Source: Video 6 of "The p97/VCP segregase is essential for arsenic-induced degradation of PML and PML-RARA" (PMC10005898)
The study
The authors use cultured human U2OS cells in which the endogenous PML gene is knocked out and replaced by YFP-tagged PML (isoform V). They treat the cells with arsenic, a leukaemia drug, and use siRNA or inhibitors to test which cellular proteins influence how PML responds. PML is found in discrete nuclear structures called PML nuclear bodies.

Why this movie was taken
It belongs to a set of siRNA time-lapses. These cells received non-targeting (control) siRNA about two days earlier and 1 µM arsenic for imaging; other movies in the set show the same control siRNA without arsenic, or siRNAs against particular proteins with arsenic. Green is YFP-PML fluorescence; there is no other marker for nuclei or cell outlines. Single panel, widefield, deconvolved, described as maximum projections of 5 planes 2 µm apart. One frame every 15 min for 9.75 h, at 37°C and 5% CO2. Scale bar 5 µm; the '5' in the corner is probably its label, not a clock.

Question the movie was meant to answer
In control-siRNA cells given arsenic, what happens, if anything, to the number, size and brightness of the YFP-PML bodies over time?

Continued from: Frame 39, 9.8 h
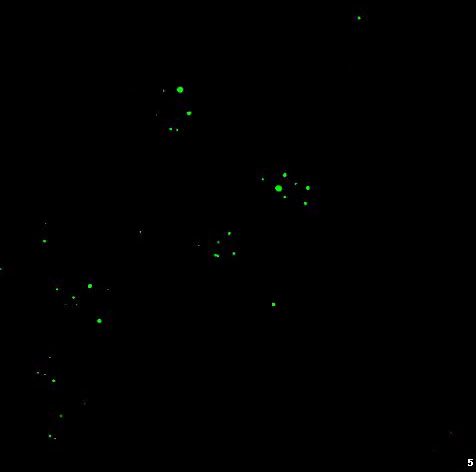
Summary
PML bodies are nuclear shells that exchange PML with a soluble pool. From other work, arsenic binds PML, drives it into bodies and promotes SUMOylation; RNF4 is required for degradation, PML-V being the most readily degraded isoform [PMC3889398], TOPORS also contributes and p97 extracts ubiquitinated PML [PMC12002637]. YFP-PML shows the net result, not these steps.

PML declined almost from the start, first in dim cells. Cells toward the right were about a third dimmer by 1.5 h and nearly empty by 5.4 h. One bright nucleus, below the central one, faded steadily from about 2.3 h and was empty at 5.6 h. The two upper nuclei kept 11 and nine bodies at 4.9 h, then thinned to about six and seven at 9.8 h, retaining their dominant ones. The central nucleus held nearly full brightness until about 3.3 h and then lost more than two thirds of it. Nuclei crawled and turned throughout, so single bodies also flickered through focus.

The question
The movie shows a clear loss. Away from the field edges, detectable bodies fall from 130 at 0.0 h to about 101 at 1.5 h, 69 at 4.9 h and 36 at 9.8 h; their summed brightness falls to about 83, 51 and 24%. Cells lose at different times. Most bodies dim before vanishing, while the largest bodies in the upper and lower-left nuclei stay bright or become moderately brighter. No shared early enlargement appears.

The no-arsenic control-siRNA movie keeps its body number and becomes somewhat brighter, so the loss is most likely due to arsenic, not bleaching. With p97 siRNA and arsenic, body number falls but about four fifths of the brightness remains, in fewer, larger bodies. That supports removal through p97. Each condition is a single field, and nothing here tests RNF4. Focus, joining and display saturation still affect individual bodies.

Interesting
1. Dominant bodies outlast small ones in the two upper nuclei and the lower-left one, yet large bodies fade in the central nucleus and the one below it. Size alone therefore does not protect a body. PML may move into a favoured body, removal may differ between cells, or equal loss may push only small bodies below detection. I am confident of the pattern, not the cause. Unsaturated 3D intensity tracking and photoconvertible PML could separate these.

2. Bodies touch repeatedly and usually part, but two pairs stay joined. One, in the nucleus below the central one, is single from 2.3 h until that nucleus fades; the other, in the central nucleus, is single from 6.4 h for well over an hour and initially about as bright as the two together. Fusion is probable, but overlap in projection would also add brightness. Confidence is moderate; fast 3D imaging with labelled chromatin would test it.

3. Nuclei in one dish lose PML on very different schedules: some dim within 1.5 h, while the central nucleus holds for over three hours before falling. Starting PML content, cell cycle stage or ligase levels could set the delay. Confidence in the difference is high, in any cause low. A cell cycle reporter and tagged RNF4 and TOPORS would help.

